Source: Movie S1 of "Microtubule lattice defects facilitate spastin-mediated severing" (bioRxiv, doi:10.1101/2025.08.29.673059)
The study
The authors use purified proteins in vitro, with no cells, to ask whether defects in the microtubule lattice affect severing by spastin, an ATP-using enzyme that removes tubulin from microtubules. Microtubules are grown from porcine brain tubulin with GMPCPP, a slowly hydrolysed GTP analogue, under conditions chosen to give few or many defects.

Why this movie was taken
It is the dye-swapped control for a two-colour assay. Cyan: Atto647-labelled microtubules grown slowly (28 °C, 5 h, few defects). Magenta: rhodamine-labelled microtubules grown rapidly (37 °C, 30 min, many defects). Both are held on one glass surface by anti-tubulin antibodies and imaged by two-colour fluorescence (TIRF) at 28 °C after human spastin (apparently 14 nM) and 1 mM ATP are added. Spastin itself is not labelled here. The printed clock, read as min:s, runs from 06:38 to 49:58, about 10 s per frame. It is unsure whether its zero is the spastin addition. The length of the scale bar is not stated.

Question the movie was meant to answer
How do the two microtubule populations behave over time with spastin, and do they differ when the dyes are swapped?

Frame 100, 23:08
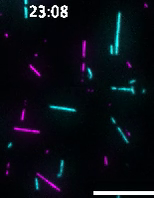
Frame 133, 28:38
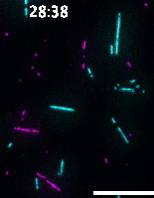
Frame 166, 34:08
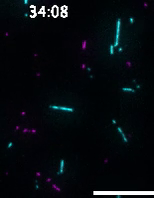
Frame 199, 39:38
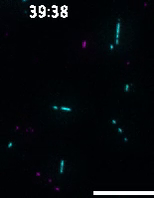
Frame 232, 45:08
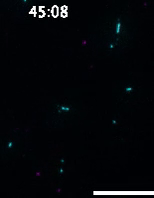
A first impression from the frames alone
Rods lose their middle and leave paired dots near the original ends, sometimes within 10 s. Seen: several short rods do not shrink from the tips to one central remnant. They open internally and leave two lasting dots near the former ends. In one Atto647 rod the change from rod to two dots takes a single 10 s interval (30:38 to 30:48), and in a rhodamine rod the break also appears within 10 s (23:18 to 23:28). Rods elsewhere stay bright, so a focus change is unlikely. Inference: a hidden, heavily thinned middle may fail at once, or two cuts may free an unanchored middle piece that diffuses away. End dots may mark antibody anchors. This implies that tubulin can leave as a whole fragment as well as dimer by dimer.

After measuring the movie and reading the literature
Cut microtubule pieces can move off whole
In 1 of 17 rods followed while spastin cut them, the middle vanished within 10 seconds and left two dots, probably because a whole piece drifted off; pieces were seen to move as units in 3 rods, but paired dots at the rod ends are not the rule.

Two limits first. The piece thought to have drifted away was never seen leaving, and the surface antibodies are unlabelled. So the cause is inferred; only the loss is seen.

Spastin pulls tubulin out of microtubules until they break. The first reader saw rods lose their middle and leave paired dots near their old ends, and suggested that whole pieces may leave.

The abrupt form occurs in 1 of 17 traced rods. The short Atto647 rod beside the long rhodamine rod lost 59% of its signal between frames 145 and 146, while a control rod did not change. The lost stretch had been flat for nine frames, and the drop was about twenty times the usual scatter. Two fixed dots stayed for several minutes.

The wider claim fails. That rod had already lost its tip and its lower piece had broken, so the dots are not at the original ends. The other four named rods changed in steps or gradually. Ends outlived middles in only 8 of 17 rods.

Pieces moving as units were seen in 3 of 17 rods, by eye. At frame 36 the same Atto647 rod's tip vanished and a dot of similar brightness appeared about 10 px away, although the total around both still fell slightly. The longest Atto647 rod's lower piece bent, vanished for a frame and came back tilted, with about half to three quarters of the missing signal. The upright rod's upper half swung before it dimmed, and partly recovered, so tilting explains some of its dimming.

The vanished middle was still the brightest part of its rod, which favours release of a piece over collapse of an almost empty wall. It had, however, dimmed to about 70% of its start, more than a control, so thinning is real. No later spot matches the missing piece. I put release at about 75%. A small flow disturbance could have triggered it, since a second rod moved in the same interval.

The source paper already says that small fragments detach from the surface, and Fig 3C shows a rod reduced to two dots. What it leaves out, as far as I found, is detail: one timed middle loss, two swinging pieces and one recaptured tip. The authors' 2 s data could show how often pieces leave whole. This is a modest caution about the assay, not a new mechanism.

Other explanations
1. A thinned middle collapses at once: about 15%. For: the middle was at about 70% of its start while a nearby short control kept about 89% (118->105), so real thinning beyond bleaching; in the short low Atto647 rod the middle fell 83->58 before opening. Against, in the abrupt rod: the middle kept more of its signal (69%) than its flanks (55% and 41%), and was brightest.
2. Very fast dimer-by-dimer removal within 10 s: about 5%. Frames are too far apart to exclude it. Against: flat for 9 frames before. About 1 micrometre of lattice (my rough scale from Supp Fig 2A) would be over a thousand dimers (inference).
3. Focus, bleaching or a splice: under 2%. Control rod unchanged, neighbours sharp.
4. Middle tilted out of the TIRF layer but still attached: a few per cent; it never came back, unlike pieces in two other rods.
Not exclusive: a flow pulse as trigger. The longest rod's lower piece also moved off in frame 146 and already kinked in 145; other loose pieces in that crop did not visibly move. Untested.
Protective anchors at rod ends as a rule: came out against (8 of 17).

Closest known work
Nearest: the source preprint 10.1101/2025.08.29.673059 (opened). Same assay; states that small fragments detach and shows a two-dot end state. Left as new: only small details, namely one timed middle loss, two swinging pieces and one recaptured tip.
PMC13229199 (opened, passages): spastin extracts tubulin, making nanodamage before visible severing; no surface release of fragments in the passages read.
PMC6618852 (opened, passages): katanin on antibody-held taxol microtubules, polymer loss measured by intensity; different enzyme; no fragment release in the passages read.
PMC3521757 (opened, passages): spastin binding and diffusion; does not address this in the passages read.
PMC532392 (opened, passages): fly spastin genetics; not relevant.
Other search hits were seen as titles and openings only. The search was limited to open papers, so absence there is weak evidence.

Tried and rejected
Focus, drift, bleaching, splice: rejected as causes. End-survival test: no end preference, so 'dots near original ends' is dropped as a rule. Coincident losses: frame 145->146 in 2 rods, 207->208 in 3; a brief disturbance is not excluded. First box for the recaptured dot was misplaced, corrected in a check. First landing-spot detector was swamped by cross-talk and lasting spots; replaced. 
Landing spots are weak evidence: 5 Atto647 arrivals (frames 98, 132-138, 145, 166, 171-172), none before 98, but Atto647 cuts begin by frame 36, so timing is not a clean control; the frame-145 spot precedes the frame-146 loss and cannot be that piece; the detector ignores spots near rods, so it misses the frame-36 dot; rhodamine arrivals were 3 (frames 87, 90, 135), one lasting 34 frames. Rhodamine hits at 98 and 166 are bleed from cyan. Their source is unknown.

